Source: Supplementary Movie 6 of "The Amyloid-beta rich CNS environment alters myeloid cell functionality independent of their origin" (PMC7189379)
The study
The authems use 2-photon microscopy through a cranial window in living mice to compare the brain's own microglia with myeloid cells that come from the bone marrow, with and without Alzheimer-like amyloid-beta plaques.

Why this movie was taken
It is one of four laser-lesion conditions (with or without plaques; own microglia or peripheral cells). The mouse is Frac-GFP;APP+;TK+: it carries the plaque-forming APPPS1 transgene, was irradiated and given tdRFP bone marrow, and its own GFP-labelled microglia were depleted with ganciclovir. Red is tdRFP in peripherally derived myeloid cells. Methoxy-X04, injected beforehand, labels amyloid plaques (blue channel; appears blue to magenta here). A focal lesion was made in the cortex with a 3 s laser pulse just before imaging, at most 12 days after surgery; the lesion is autofluorescent, but its position is not marked. Single panel. Stacks were taken every minute; the printed clock runs 00:00 to 00:30, read as minutes (the supplement says 28 minutes). Fields are stated as 300 × 300 µm; no scale bar.

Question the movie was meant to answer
In plaque-containing cortex, do the processes of peripherally derived myeloid cells move after a focal laser lesion, and if so where and how fast?

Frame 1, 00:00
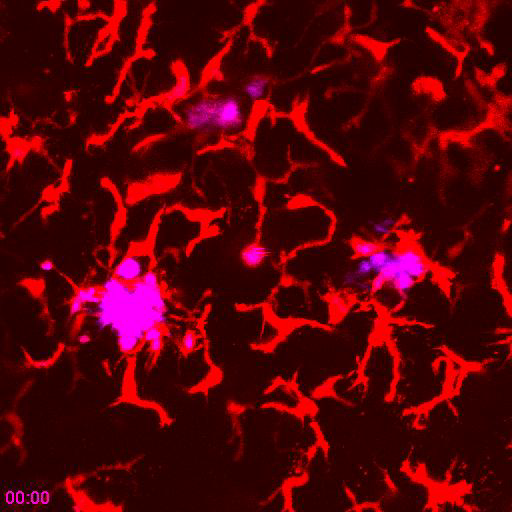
Bone marrow-derived myeloid cells now occupy this plaque-bearing cortex, in place of the mouse's own depleted microglia. tdRFP fills their bodies and branches, showing an established network: many have elongated bodies with a few thick arms, others branch more finely. Methoxy-X04 marks a large dense plaque, a smaller one across the field and a fainter deposit beyond the upper cells. Around the first two, tdRFP-positive bodies and processes press against the amyloid, consistent with a plaque-associated population, while others sit in the tissue between.

In healthy brain, resident microglia sweep their processes through the neuropil; when cells are ruptured, leaking ATP and its breakdown product ADP act on P2Y12 receptors and draw nearby tips to the injury within minutes, while the cell bodies largely stay put. The experiment asks whether marrow-derived cells can do the same. In another replacement model, cortex filled with such cells held fewer P2RY12-positive cells than normal (PMC7504855), so their use of this receptor cannot be assumed.

The compact round spot between the two plaques, 8–9 µm across and bright in both channels, is very probably the autofluorescent lesion: it lies at the centre of the field, close to where the companion movies show theirs. Both plaques lie about 60 µm from it. One slender process already reaches it from above, but this may be chance. Neighbouring arms still point in various directions, so no collective convergence is evident yet.

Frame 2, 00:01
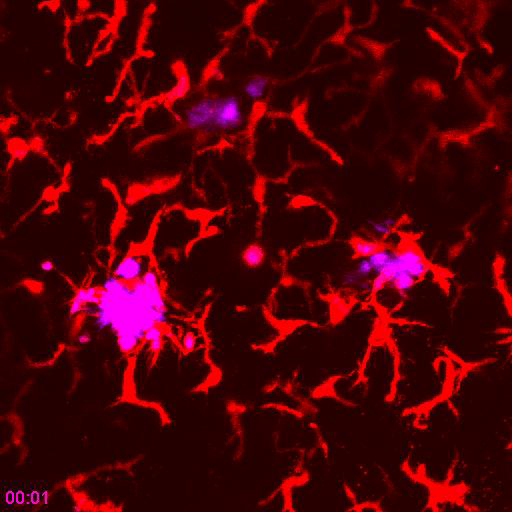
The marrow-derived cells have not yet mounted a visible directed response. Around the probable lesion, their main arms keep the same courses and no new tips have entered the empty neuropil beside it. The slender process above the spot looks thinner and more broken near its end, so its apparent contact is not strengthening; whether it has withdrawn slightly or slipped out of the imaged depth is unclear.

Cells far from the spot, especially beyond the smaller plaque, lose tdRFP signal as whole bodies and branches while staying in place. That fits a small change in imaging depth better than retraction.

Cells pressed against both plaques keep their positions, as expected over one minute. In healthy cortex, resident microglial tips advance toward such injuries at roughly 1–2 µm per minute, so even a prompt response would barely show here. This interval therefore gives a baseline, not evidence that these cells cannot respond.

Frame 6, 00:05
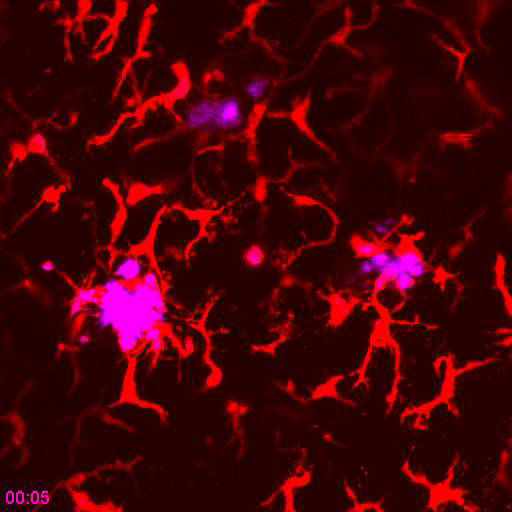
The marrow-derived cells nearest the probable lesion are now remodelling their fine tips, the first sign of a local response. The branched cell between the large plaque and the spot grows a fringe of thin, beaded extensions on its lesion-facing side from about 00:03, spreading several micrometres by 00:05. The curved arm across the spot frays at its tip, and a plaque-side cell below becomes bushier with a new side twig. Nearby bodies largely hold position, so this is probably actin-driven process growth rather than migration. Diffusing ATP or ADP is a plausible trigger, but nothing here reports it.

The response is not yet a convergence: one new thread passes above the spot, and none clearly touches it. The slender process above keeps fading, so it was not an early responder.

The cell below the spot loses its upper arm and much of its body. Retraction is possible, but distant cells also dim, so changing depth probably contributes. The fringes cluster around the spot, which depth alone explains poorly.

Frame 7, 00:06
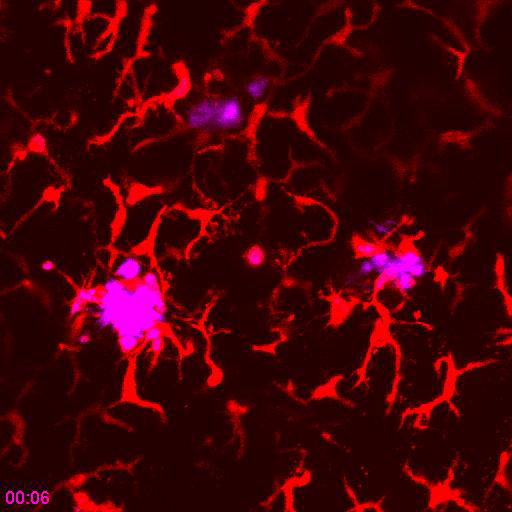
The marrow-derived cells continue remodelling fine tips near the probable lesion, but have not converged on it. The branched cell on the large plaque's side keeps its lesion-facing fringe, now more looped and beaded, with little net advance. The curved arm opposite gains a small side twig while its main shaft holds its course. Tips that persist but rearrange suggest repeated extension and withdrawal, probably by actin turnover, rather than steady growth up a gradient.

Tip motility is not confined to the lesion. On the cell anchored below the smaller plaque, a short twig on the side arm pointing away from the spot becomes a knob about 3–4 µm further out, while the arm's end bends. This is probably ordinary surveillance, or a response to local cues, and it weakens the case that every new tip reflects injury signalling. Cell bodies and plaque contacts stay in place, so these cells are moving processes without migrating.

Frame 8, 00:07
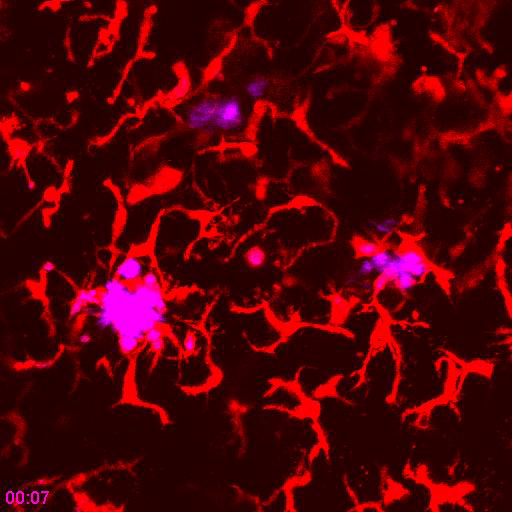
The marrow-derived cells did not suddenly multiply or grow in this minute. Whole tdRFP-positive bodies and thick arms appear at once across the field, far faster than migration allows, while plaques and many existing arms stay in place, so the imaged depth has evidently been reset.

That corrects an earlier doubt: the cell below the probable lesion, which seemed to lose its upper arm and body, is intact, so its loss was mainly sinking focus rather than retraction.

The recovered view shows fine, beaded tips on the lesion-facing sides of several cells. They form a loose, uneven ring: the curved arm's tuft lies about 7–8 µm from the spot's edge, the branched cell's beads about 11 µm, the cell below's about 14 µm, and the arms beside the large plaque further out. This supports the spot's identity as the lesion and suggests a shared local cue, possibly purines from damaged cells. When these tips formed is unknown, because part of the fringe was out of view a minute ago, and none clearly touches the spot. The long arm now passing beside it was probably revealed, not newly extended.

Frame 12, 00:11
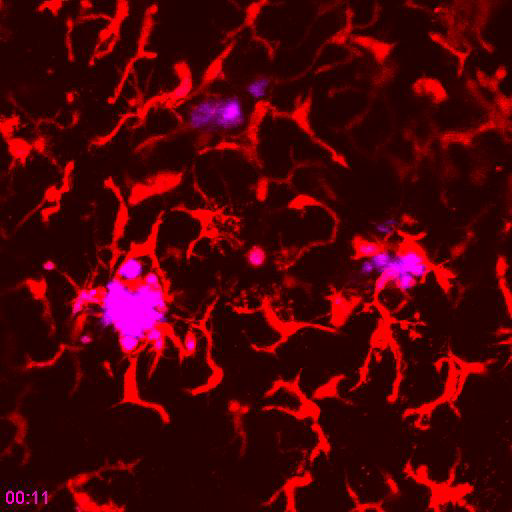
The marrow-derived cells are now building directed tufts around the probable lesion, remodelling process ends while their bodies stay put. The branched cell's fringe grows from sparse beaded twigs into a dense, looped brush, with its lower tips reaching toward the spot. Across from it, the tuft on the lower end of the curved arm fills out. The cell below raises a row of fine beads from its upper arm, which itself becomes more broken, as if its ends were splitting into finer branches.

The advance is led by one cell. The branched cell's nearest tips now lie roughly 5–7 µm from the spot's edge, against about 11 µm four minutes ago, a net gain of about 1 µm per minute. The curved arm's tuft holds at about 6–7 µm and the front of the cell below does not clearly move, so these two are remodelling in place. None touches the spot. Three cells facing inward from different sides favour a cue spreading from the spot, possibly purines.

The long arm beside the spot fades within a minute without visibly shortening, so drifting depth explains its loss better than retraction. Twigs below the smaller plaque also keep rearranging, so background motility continues.

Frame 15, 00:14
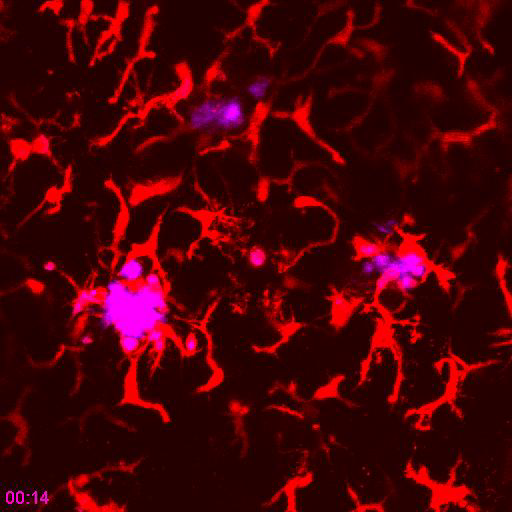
The marrow-derived cells are pushing their lesion-facing tufts further into the neuropil, but unevenly. The branched cell stays anchored while its brush lengthens from compact loops into longer, ragged strands, gaining a few micrometres; its nearest tips are now only about 3–4 µm from the spot's edge. Across from it, the curved arm's frayed end becomes a more continuous shaft with a small tuft on its inner side, probably some twigs consolidating as others withdraw. None clearly touches the spot.

The cell below loses most of its upper arm, while the tufts at that arm's end become denser and more upright and their front gains about 3 µm. Drifting depth cannot easily move a front inward while the arm behind it fades, so the tip growth is probably real. The fading itself could mean cytoplasm moving from a thick arm into fine branches, but the side arm shortens too and a large cell further away loses its body within about a minute, so depth again explains much of the loss.

Cells around both plaques keep their positions, so the visible response still comes from process tips, without recruitment of whole cells.

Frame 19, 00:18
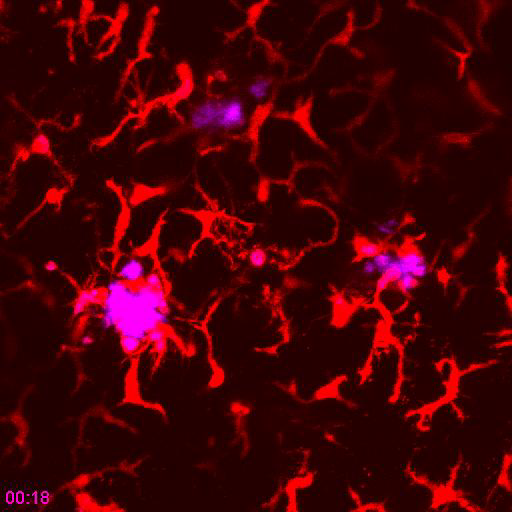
The marrow-derived cells are now closing on the probable lesion from at least two sides. The anchored branched cell extends its lower strands until the nearest lie at or within about 2 µm of the spot's edge, probably touching it, while its upper strands consolidate into thicker branches that end in a closed loop. Opposite, the curved arm, which had barely advanced before, builds beaded side twigs that reach to within about 2–3 µm, gaining roughly 4–6 µm in four minutes.

The cell below turns its loose tufts into a more continuous arm toward the spot, whose front advances by about 3 µm and remains about 11 µm from the edge. Its body thins, but distant cells dim as well, so lost focus probably explains that. A process from a cell beside the large plaque also begins to lengthen faintly past its former end, so a fourth cell may be joining.

The abrupt dimming of the curved arm's far end and of a cell beside the smaller plaque in the last minute also fits depth drift.

Plaque-associated bodies largely stay put, so amyloid nearby does not prevent neighbouring cells from sending processes toward injury.

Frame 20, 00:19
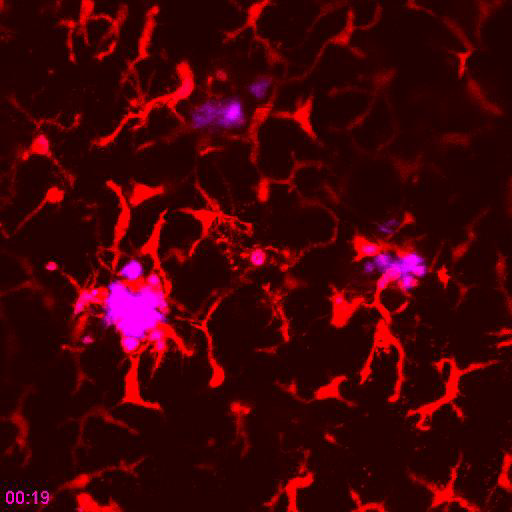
The marrow-derived cells hold most of their approach to the probable lesion in this minute. The branched cell keeps its lower strands at the spot's edge, though they look more beaded, and the curved arm keeps its beaded tip at about the same distance opposite. At about 1 µm per minute, a further step would barely be resolved, so this does not show that the response has stopped. New fine threads do appear under the spot on the side facing the large plaque, about 3 µm from its edge, where the branched cell's lowest strands and the process from the plaque-side cell approach each other; which cell owns them is unclear.

The curved arm's outer shaft fades along its unchanged course, while a cell body on the smaller plaque dims and loses a short process without sliding away. Distant cells dim in the same minute, so drifting depth explains this better than retraction or release from amyloid. Signal close to the spot does not fall with the rest, which suggests that fine processes are still gathering there.

The cell below keeps its lesion-facing branches while its side arm breaks up, which the same drift can explain.

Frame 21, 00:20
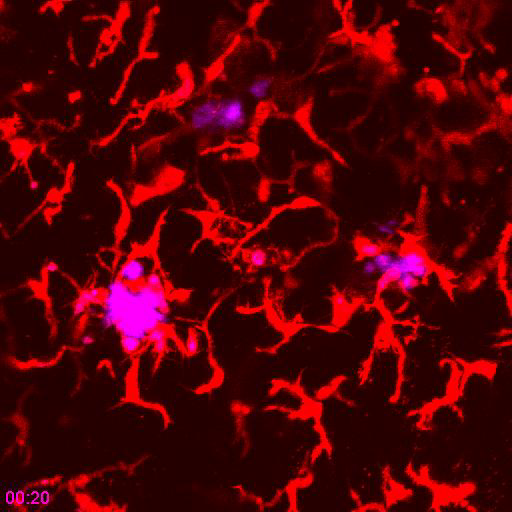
The marrow-derived cells keep fine tips close to the probable lesion, but the apparent surge of bodies and thick arms elsewhere is another reset of imaging depth. Cells reappear whole across the field within a minute while the plaques stay put, far too fast for recruitment or growth.

The restored view resembles that of 00:07, so the two can be compared. The cell below has its body and thick arm intact, but its upper arm now ends in a slender column about 6 µm from the spot's edge, against about 14 µm at 00:07. That is real extension by an anchored cell, over and above the change of focus. Beaded tips fill much of the space around the spot that was empty at 00:07, although the branched cell's lower strands look sparser than a minute ago.

The curved arm now joins a visible body that also sends the long arm past the spot. That arm ends where it did at 00:07, so its disappearance was loss of focus, and it has not turned toward the injury while the same cell's other arm has built a tuft there. Processes of one cell therefore seem to respond separately. The body on the smaller plaque also returns, so it never left the amyloid.

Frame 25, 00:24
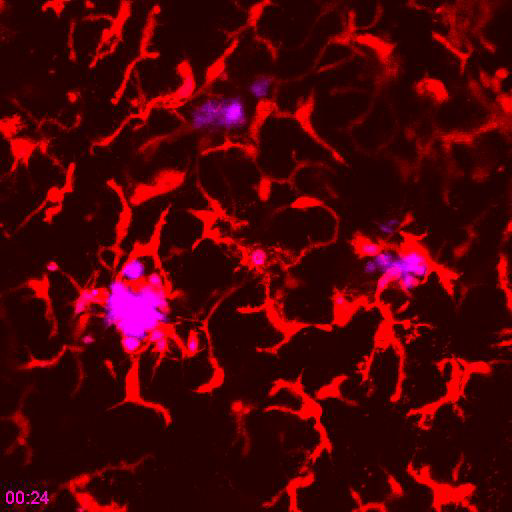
The marrow-derived cells now converge on the probable lesion from four sides, and their scattered tips become a dense spray around it. The branched cell stays anchored while its looped brush thins and its lower strands merge into a thicker, nearly continuous branch ending in fine tips at the spot's edge. It is probably stabilising productive, lesion-facing branches while withdrawing others. An upper strand briefly curls into a loop at 00:23 and loses it a minute later.

The curved arm keeps its shaft in place, with beaded twigs bridging most of the gap to the spot. The cell below extends its upper arm by another 4–5 µm as a knobbly column that joins the spray by 00:23–00:24. A long process from the cell beside the large plaque, whose end lay over 20 µm away at 00:11, lengthens along a smooth course to within about 3 µm of the spot, although its body sits almost 100 µm off. Such inward growth from separate cells strengthens the case for a shared injury cue, although contact at this resolution is not proof of engulfment.

The long arm past the spot fades over about three minutes while its cell body stays bright. Other structures dim too, so renewed depth drift is likelier than retraction. Plaque-associated bodies remain in place.

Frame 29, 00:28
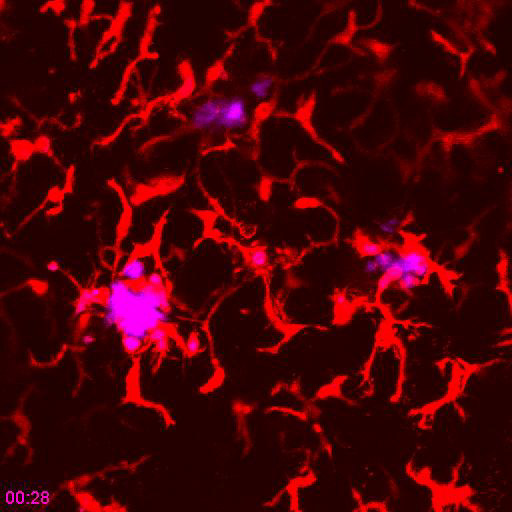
The marrow-derived cells are consolidating their convergence, turning the loose spray around the probable lesion into fewer, firmer branches. The anchored branched cell now joins the spot through one thick, nearly continuous arm that ends in a compact tdRFP-positive cuff, while its ragged outer strands are lost. The cell below replaces its knobbly column with a slender, continuous process that meets the cuff by about 00:26. Stabilising branches that arrive while withdrawing others is the likely logic. The curved arm lags: its beaded tips stay clumped just short of the spot.

Another fine process, running down from above past the branched cell's shoulder and probably belonging to a different cell, lengthens toward the lesion. Around 00:27 its end forms a closed loop about 8–9 µm across, short of the spot. It could be a phagocytic cup around debris, but similar loops formed and vanished nearby at 00:18–00:19 and 00:23, which favours a curling, exploratory tip. Nothing here identifies its contents.

The cell below also loses the base of its side arm, leaving the tip isolated. Retraction is possible, but a large cell further away fades in place, so depth drift probably contributes. Plaque-associated bodies stay put.

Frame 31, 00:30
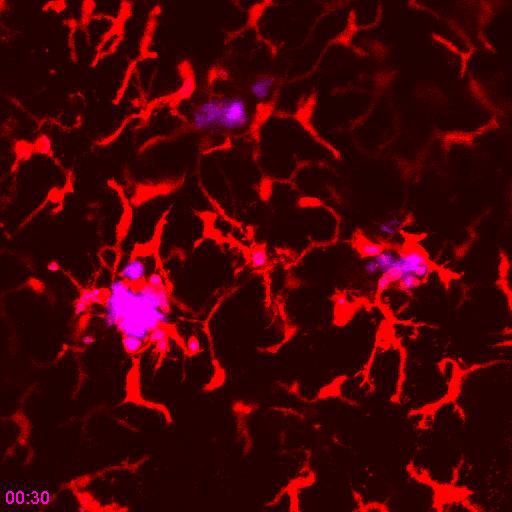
The marrow-derived cells strengthen their contacts with the probable lesion as the last arm joins. The curved arm replaces part of its clumped tuft with a more continuous branch, and its fine strands now reach the spot's underside. The long process from the cell beside the large plaque, which was already close by 00:24, becomes firmer and appears to meet the spot from below, while other structures dim. The branched cell keeps its thick arm on the cuff.

The closed loop on the process descending past the branched cell opens into a hook by 00:29 and collapses into a knobbly tip by 00:30. That again favours a curling, exploratory process over a phagocytic cup, although a cup that closed is not excluded.

The cell below breaks into segments and loses its side arm, but a distant cell fades too, so depth drift probably contributes.

Over 30 minutes, these cells sent processes inward at about 1–1.5 µm per minute while their bodies stayed put, despite nearby amyloid. In healthy cortex, resident microglia likewise converge on a laser injury within about 20–30 minutes (PMC7769883). The purine cue remains inferred.

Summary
Marrow-derived tdRFP cells populate this plaque-bearing cortex, with branched arms in the neuropil and bodies pressed against Methoxy-X04-positive amyloid. At 00:00 they show no convergence on the bright central spot that is very probably the lesion. From about 00:03–00:06, the nearest branched cell sprouts fine, beaded tips facing it and the curved arm opposite frays into a tuft. By 00:11–00:14 the branched cell has a dense brush and the cell below raises tufts. The first tips reach the spot's edge by about 00:16–00:18; the cell below and a cell beside the large plaque arrive by about 00:24. Sparse strands then give way to a few thick branches.

Cell bodies and plaque contacts stay put, so cells respond by remodelling processes, probably through actin turnover. Purines from damaged cells are a likely attractant, by analogy with resident microglia, where the response depends on P2Y12 and actin (PMC7769883), but nothing here measures either. Sudden reappearances at 00:07 and 00:20 are depth resets, not recruitment.

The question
Yes: processes of these peripherally derived cells move, and nearby ones converge on the probable lesion. The branched cell's nearest tips start some 16–19 µm from the spot's edge at 00:03–00:06, lie about 5–7 µm away at 00:11 and arrive by about 00:16–00:18, roughly 1.2–1.4 µm per minute. The cell below advances about 20 µm in 23 minutes, roughly 0.9 µm per minute, in a steady front that continues across both depth resets. Views at similar depth show the same change: between 00:11 and 00:24, mean tdRFP signal 6–12 µm from the spot's centre more than doubles while that of distant tissue is unchanged.

Direction is therefore clear; speed is approximate, because depth drift hides faint tips, and a few cells in one animal were measured. For comparison, resident microglia approached photodamage at about 1.2–2.6 µm per minute elsewhere (PMC6513965). In the companion movie of resident microglia with plaques, very few processes come within 30 µm of the lesion by 00:30, in line with the impaired response reported for resident cells in APPPS1 mice (PMC3620049). That lesion spot is larger and each condition is a single movie, so the contrast is suggestive only.

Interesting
1. The branched cell explores with a brush (00:14), then keeps one thick arm (00:28–00:30), a sequence that holds at similar depth. It may stabilise successful branches and prune others. Fairly confident of the sequence, not the mechanism; test with actin and microtubule reporters and faster, deeper stacks.

2. The slender process touching the spot at 00:00 turns beaded within a minute, is nearly gone by 00:06, and stays absent at 00:09–00:11, when the depth matches the start well. Loss of focus alone is therefore unlikely: the laser may have severed or bleached it, or it retracted. Moderate confidence; test with pre-lesion stacks and high-resolution volumes.

3. A cell beside the large plaque sends a process to the spot from a body almost 100 µm away, while cells gripping the smaller plaque do not visibly reorient. Both plaque edges lie about 60 µm from the spot, so distance to the plaque does not explain the difference. Tight amyloid engagement could hold processes in place, or the responding cell simply had an arm already pointing inward. Low confidence; test with repeated lesions at matched distances from plaque-bound and plaque-free cells.

4. One cell builds a tuft on its curved arm, while its long arm, passing within several micrometres, ends in the same place at 00:07 and 00:20. Processes of one cell may respond separately, or the long arm may lie at another depth. Low confidence; test with full three-dimensional tracking.

